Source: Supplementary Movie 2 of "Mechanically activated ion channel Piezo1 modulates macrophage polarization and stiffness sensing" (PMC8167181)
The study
The authors use mouse bone marrow-derived macrophages to test what Piezo1, a mechanically activated cation channel, does in calcium signalling and in responses to soluble signals and substrate stiffness.

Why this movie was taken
It compares macrophages given non-target siRNA (siControl, top row) or Piezo1 siRNA (siPiezo1, bottom row), on fibronectin-coated dishes for 72 h. They were imaged after acute addition of Ringer solution alone (Unstim., left) and then Ringer with 100 ng/mL IFNγ/LPS, an inflammatory stimulus (right); left and right appear to be the same field. Cells express Salsa6f, tdTomato fused to the calcium sensor GCaMP6f. The colour scale, labelled G Intensity, runs from purple (low) to yellow (high); green GCaMP6f signal brightens when cytosolic calcium rises. Confocal microscopy. Asterisks added by the authors mark calcium event locations; a closing still colours them by number of events (blue 1, green 2, yellow 3 or more). The clock starts at 0 s; frame interval is not stated. Scale bar 50 µm.

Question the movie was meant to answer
How does calcium activity compare across the two siRNA treatments, with and without the stimulus?

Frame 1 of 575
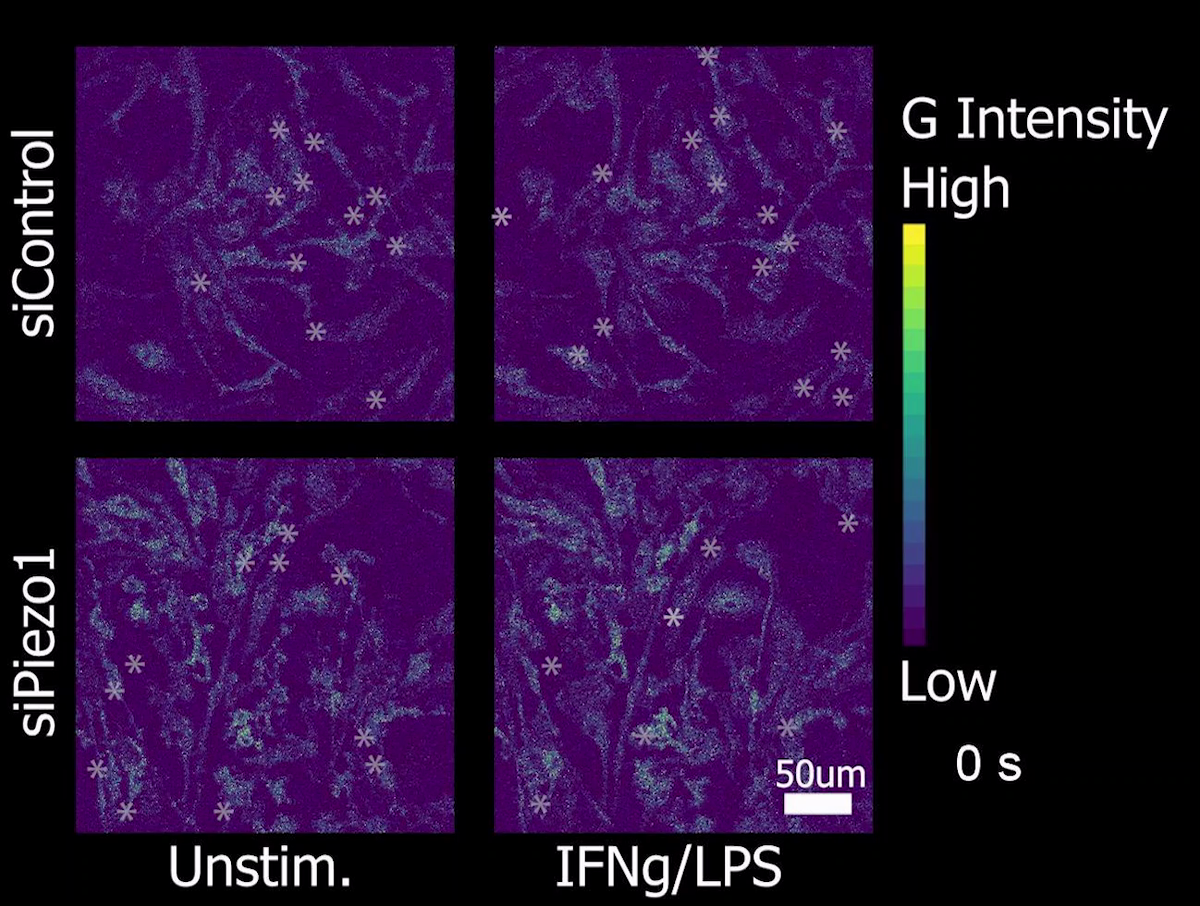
These macrophages keep cytosolic calcium near 100 nM, against roughly millimolar levels outside and large stores in the ER, so opening channels in either membrane can produce a brief rise before pumps clear it. Piezo1 is one such route: membrane tension from adhesion, actomyosin pulling or fluid flow opens it, admitting calcium and other cations. IFNγ and LPS act through their own receptors, IFNGR and TLR4, so the experiment asks whether calcium activity after this soluble stimulus depends on Piezo1. Ringer alone controls for the disturbance of adding fluid, and siRNA should lower Piezo1 rather than abolish it.

At 0 s the cells are mostly at rest. GCaMP6f is dim and grainy throughout long, thin processes and broader cell bodies spread on fibronectin, with no cell near the top of the scale. Several rounded or clustered siPiezo1 cells look brighter, but in both conditions; because the tdTomato reference is not shown, this could reflect more sensor, thicker or crowded cells, or higher resting calcium. Resting brightness therefore cannot be compared between treatments; transient rises within each cell are the useful readout. The asterisks are already present over quiet cells, so they mark where events were scored across the recording, not activity now.

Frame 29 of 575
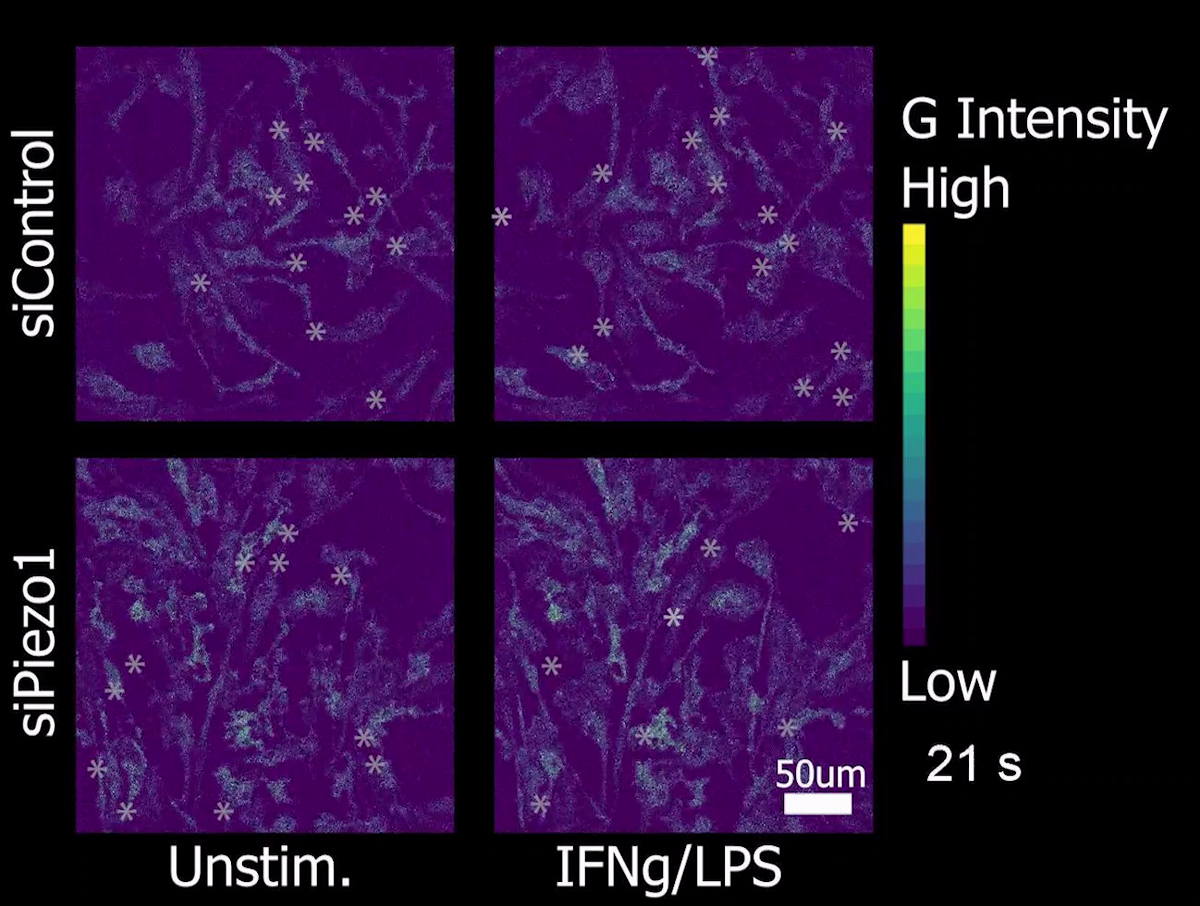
Single siControl macrophages already fire brief calcium transients in the first 21 s, while most cells in all four conditions rest. In Ringer alone, a thin stretch of one siControl cell between two scored sites brightens at about 5 s and recovers within 3 s. With IFNγ/LPS, a narrow siControl cell brightens beside an upper scored site at 5 s; a second site 35 to 40 µm away, perhaps in the same cell, follows about a second later. The first spot fires again, more weakly, at 17 to 19 s. Calcium therefore enters or is released at one place and is cleared by buffers and pumps within seconds, while neighbours stay level.

This is not a field-wide response. In the authors' companion recording, the Piezo1 agonist Yoda1 lights up most siControl cells together within about 20 s, so soluble IFNγ/LPS does not act like a direct channel opener. The bright siPiezo1 clusters hold steady; one faint flicker at the edge of the stimulated siPiezo1 field near 11 s is only a candidate.

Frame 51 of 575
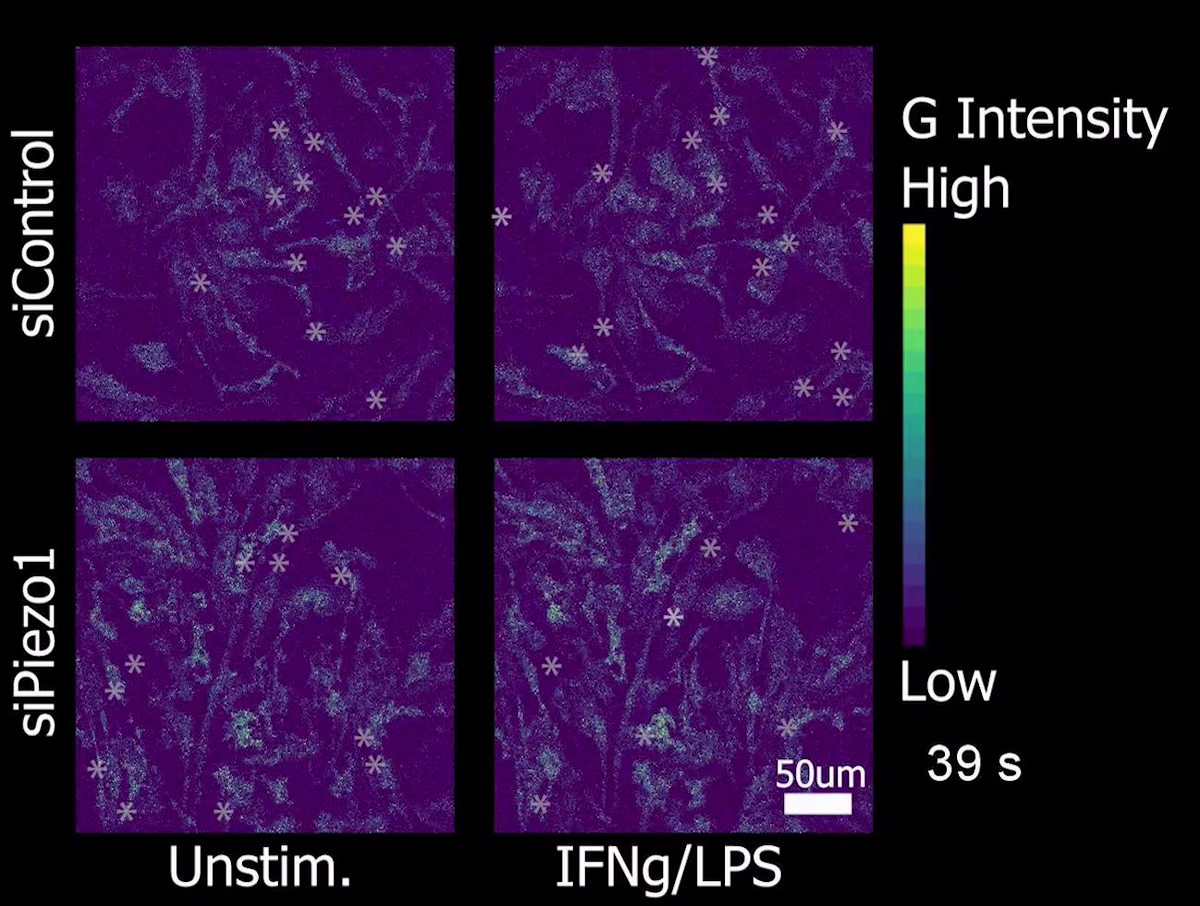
A siControl macrophage given IFNγ/LPS fires a local calcium transient in a short, thin process between two scored sites. GCaMP6f rises at 22 s, peaks at 23 to 24 s and is gone by 27 s, close to the spot that fired at 5 and 17 s. The rise covers about 100 µm² and does not light the surrounding cells, so SERCA and plasma-membrane pumps, with cytosolic buffers, contain it before it spreads.

The siControl cells should have Piezo1 and presumably pull on fibronectin. In human fibroblasts, traction evokes small, local Piezo1 flickers near adhesions, and Piezo1 knockout removes about four-fifths of them (PMC6685976). A process event of this kind would fit, but a small release through IP3 receptors would look the same, and the sensor cannot say which. Elsewhere the cells rest; faint flickers at an unstimulated siControl and an unstimulated siPiezo1 site near 38 to 40 s barely exceed the grain. The siPiezo1 clusters hold their level.

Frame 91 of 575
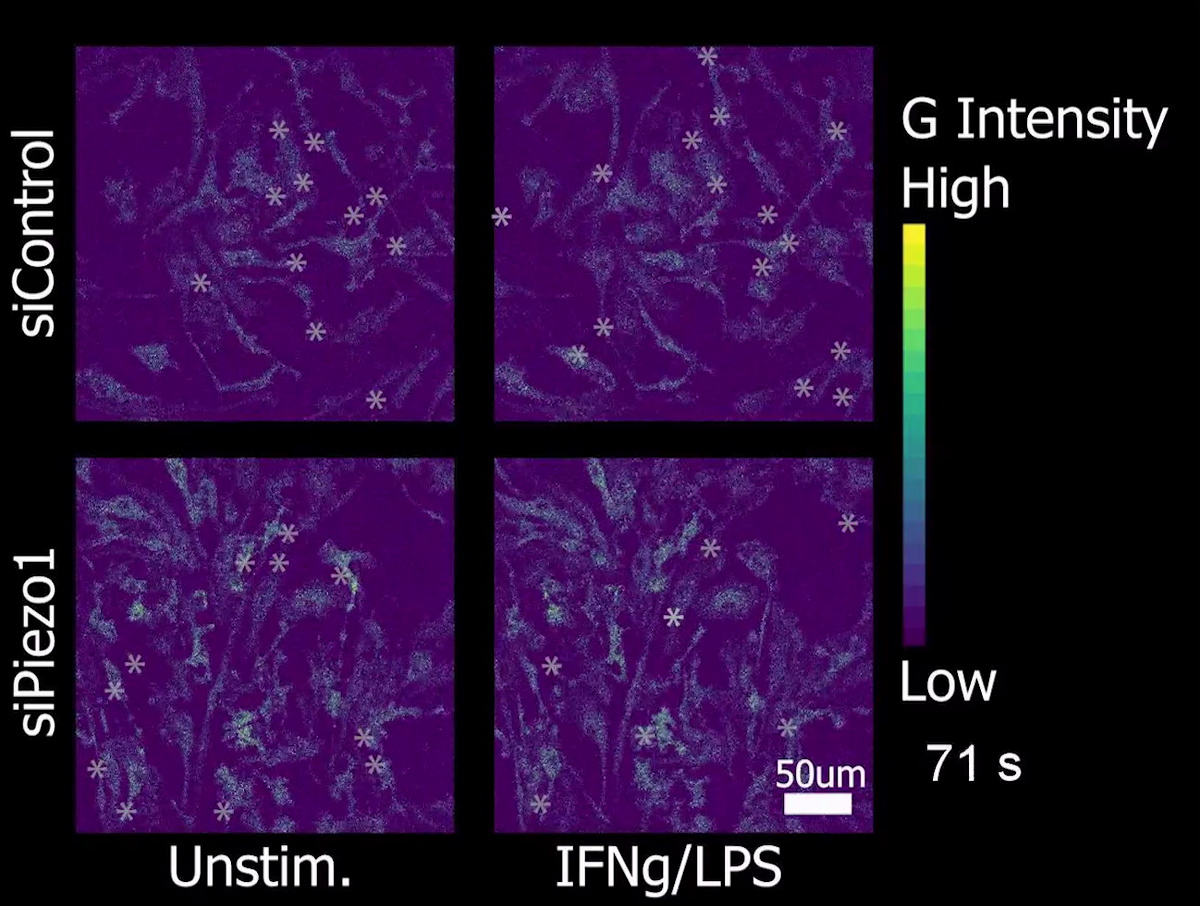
Calcium transients now appear in siPiezo1 macrophages as well as siControl ones. The clearest is in an unstimulated siPiezo1 cell, whose GCaMP6f signal is near baseline at 67 s, rises from about 70 s and is high by 71 s along a narrow stretch of the cell roughly 40 µm long, with a weaker rise in the broad part beside it. Neighbours stay level, so the trigger acts within this cell. With IFNγ/LPS, a thin siPiezo1 process near a scored site probably rises slowly to a peak at 55 s and recovers within about 10 s. Two stimulated siControl cells also show small local rises, peaking near 55 and 63 s.

Piezo1 knockdown therefore does not abolish calcium events, with or without stimulus. Residual Piezo1 is one explanation. Store release is another: in Piezo1-knockout fibroblasts the remaining events persist without external calcium (PMC6685976). The long stretch involved here would fit release through IP3 receptors that recruits more release, but the sensor cannot separate that from entry.

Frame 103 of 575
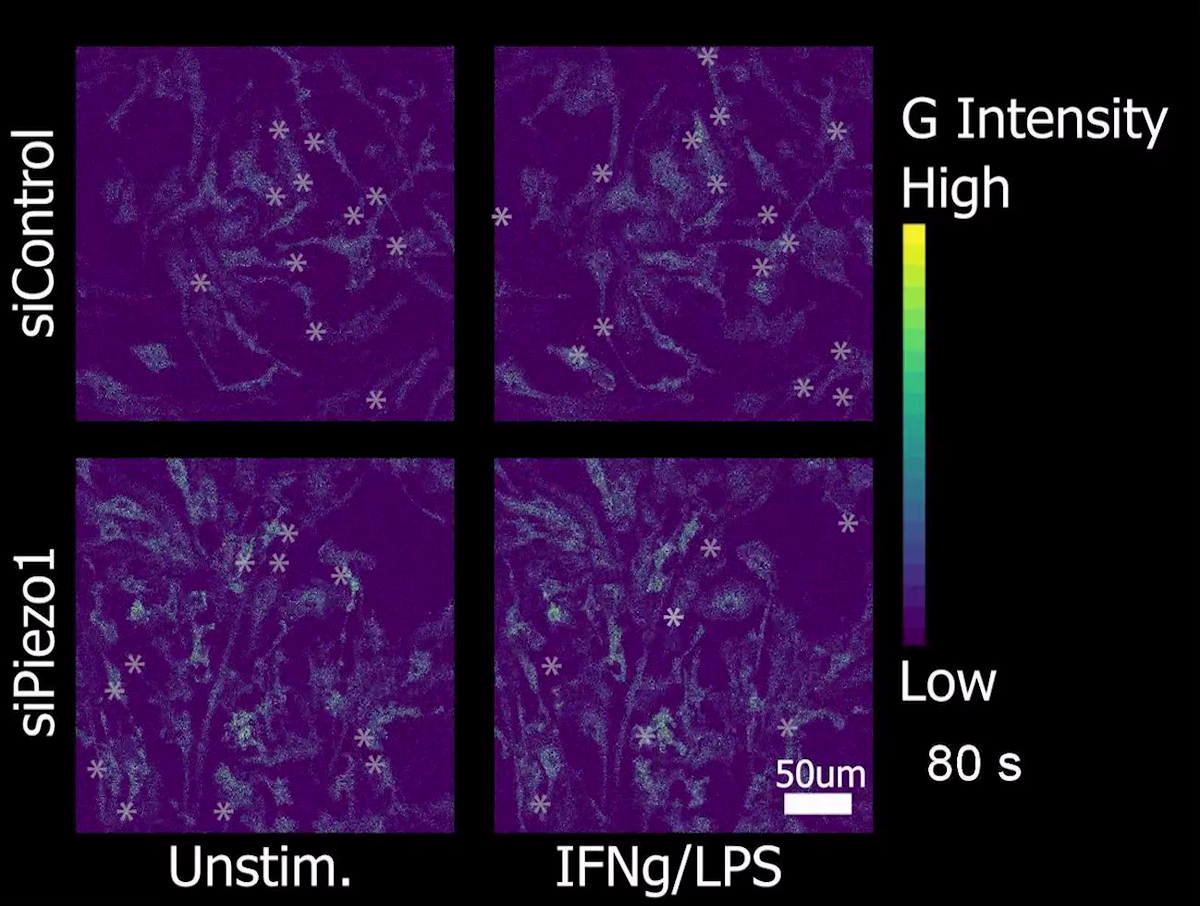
The unstimulated siPiezo1 macrophage clears its calcium. GCaMP6f peaks at 74 s along the narrow stretch of the cell, is still high at 76 s and falls close to baseline by 80 s, so the transient lasts roughly 10 s. GCaMP6f usually releases calcium within about a second, so the slower fall probably reflects SERCA and plasma-membrane pumps catching up once release or entry stops. A thin process of another siPiezo1 cell nearby also fires briefly near 73 s, at a cluster of scored sites, and a scored siPiezo1 cell given IFNγ/LPS shows a small rise at 70 to 72 s.

The stimulated siControl cell that fired at 5 and 17 s fires again at the same spot, far more strongly. It rises at 77 s, peaks at 78 s and has fallen to about half by 80 s. This peak is brighter than the siPiezo1 one but narrower in extent. Repeated firing at one spot points to a local, recurring trigger, such as tension on a Piezo1-rich patch or a sensitive group of IP3 receptors.

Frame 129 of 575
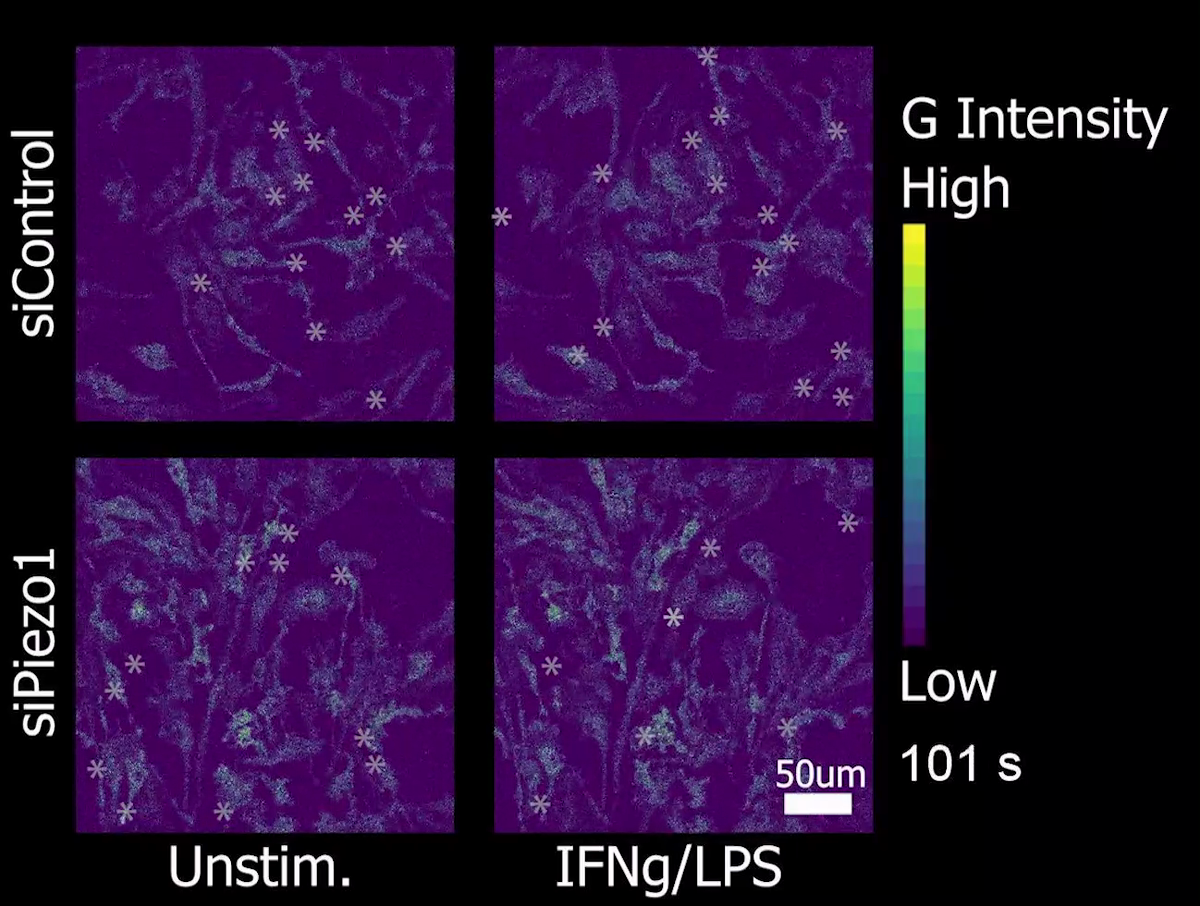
An unstimulated siPiezo1 macrophage fires a slower calcium transient. GCaMP6f at a scored site climbs from about 87 s, peaks near 91 s and has returned by about 100 s, a slower rise than the others so far. So gradual a change fits prolonged release or entry only slightly ahead of the pumps, rather than one brief opening. With Piezo1 reduced, store release is a reasonable guess, but residual Piezo1 or another channel could also supply the calcium.

The stimulated siControl cell that peaked at 78 s recovers by about 85 s. As it does, a scored site 35 to 40 µm away brightens at 85 to 87 s, as it did about a second after the same spot fired at 5 s. If both sites belong to one long cell, calcium or IP3 may be spreading along it, though two local triggers are as likely. The earlier siPiezo1 cell stays near baseline, the bright siPiezo1 clusters hold steady and no shared response appears.

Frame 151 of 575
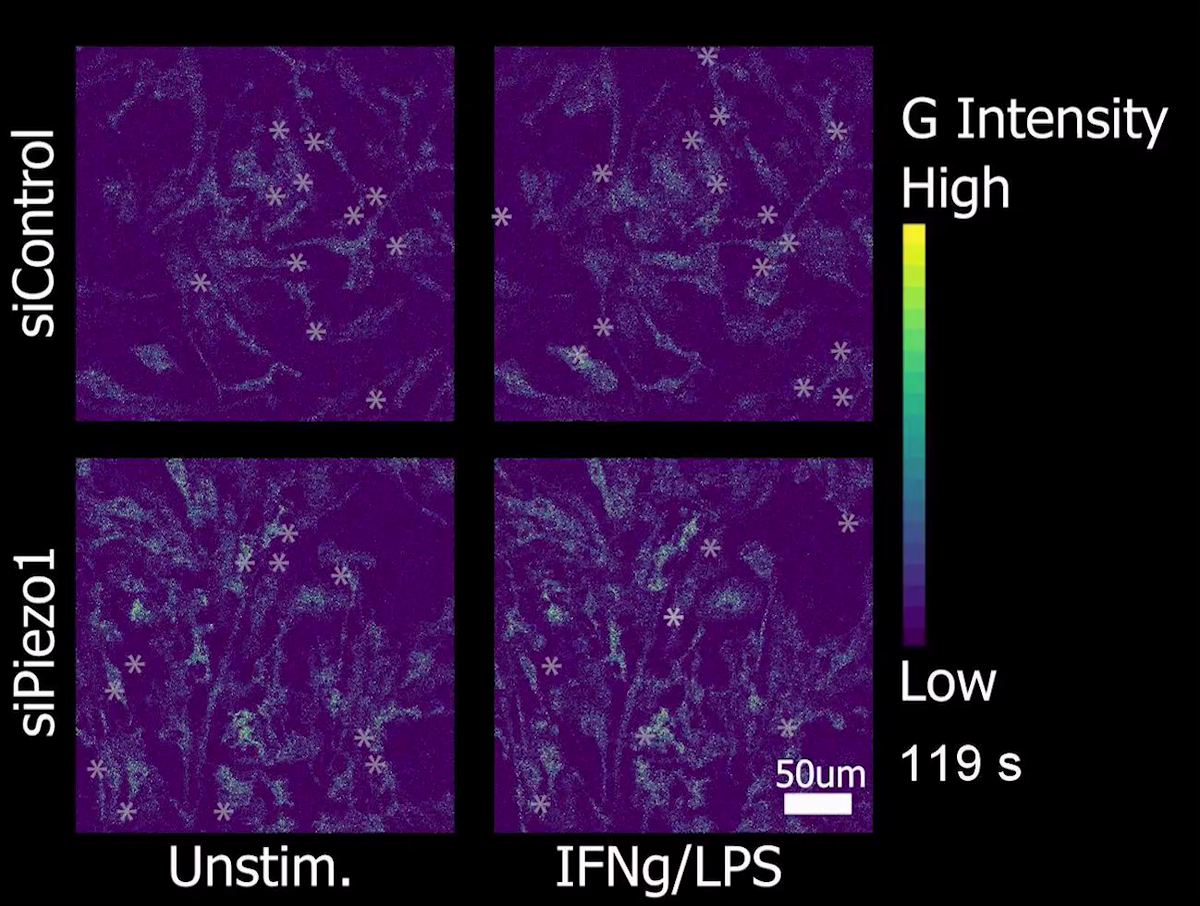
An unstimulated siPiezo1 macrophage fires another small calcium transient. GCaMP6f at a scored site near the edge of the field rises slightly from about 101 s, peaks at 105 to 106 s and is back by about 110 s, while the cells around it stay level. With IFNγ/LPS, a siControl cell shows a faint local rise at a scored site at 115 to 117 s, and a second siControl cell begins to brighten slowly toward the end of the interval. The cells that fired near 74 and 78 s stay quiet.

If IFNγ/LPS has been present since the start, almost two minutes of exposure have produced scattered events but no shared rise. That is plausible for its receptors: LPS can engage Syk and PLCγ2, and so IP3, during TLR4 uptake, and calcium influx also contributes (PMC7904555), but neither need produce one synchronous wave. With knocked-down cells still firing in Ringer, basal events do not seem to need full Piezo1 levels.

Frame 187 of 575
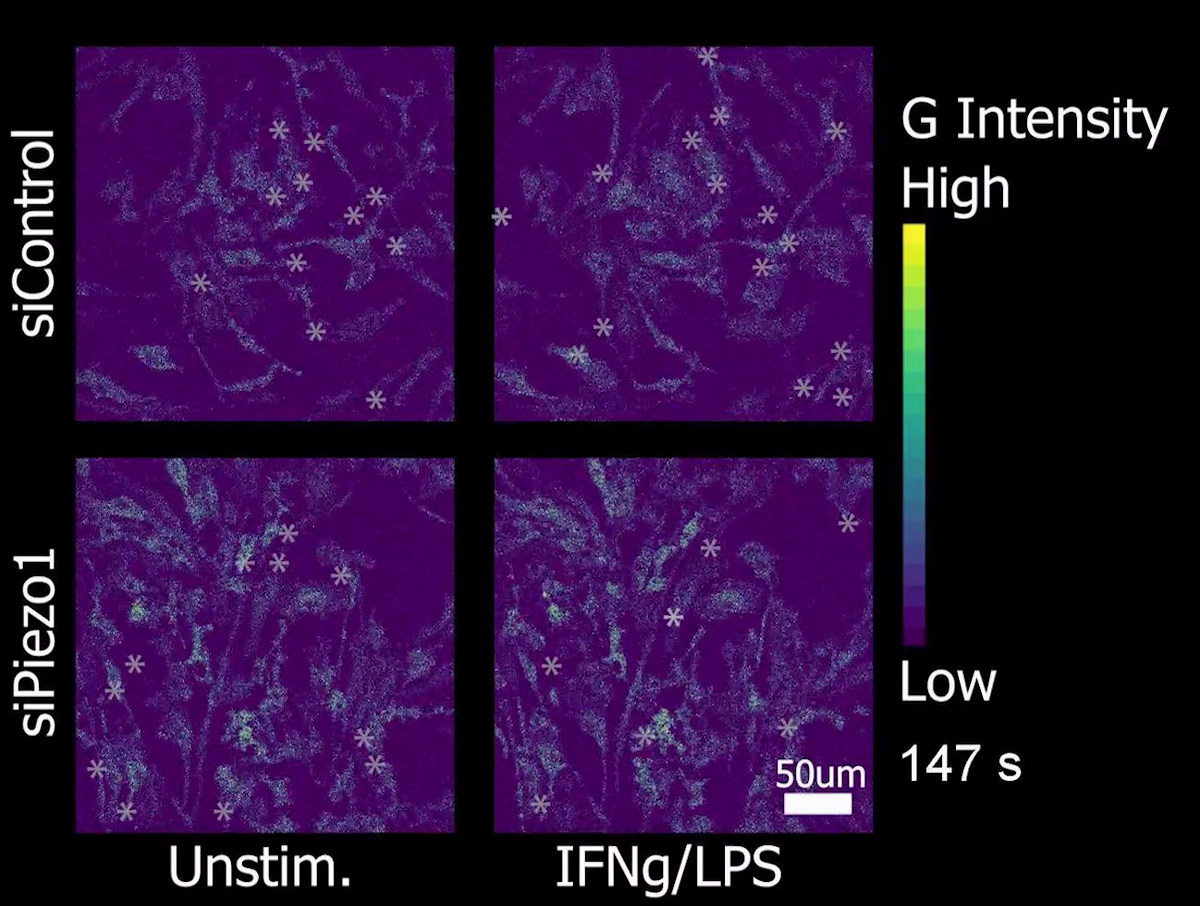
A siControl macrophage given IFNγ/LPS fires one of the strongest calcium transients so far. GCaMP6f jumps at 126 s in a compact stretch of a thin process, about 20 µm long beside a scored site, stays high to 129 s and is nearly back to baseline by 130 s. So steep a rise and fall, with the rest of the cell level, means a short burst of entry or release that buffers and pumps quickly overtake. In a thin process with much membrane per volume, brief Piezo1 opening could do this, and so could a cluster of IP3 receptors.

A second stimulated siControl cell behaves differently: its signal builds slowly to a peak near 123 s at a scored site and falls back within several seconds. A third, at the field edge, probably brightens near 137 s. No clear event appears in Ringer or in the stimulated siPiezo1 cells in this interval, which is the direction expected if Piezo1 supports stimulated activity, though one short stretch cannot establish it.

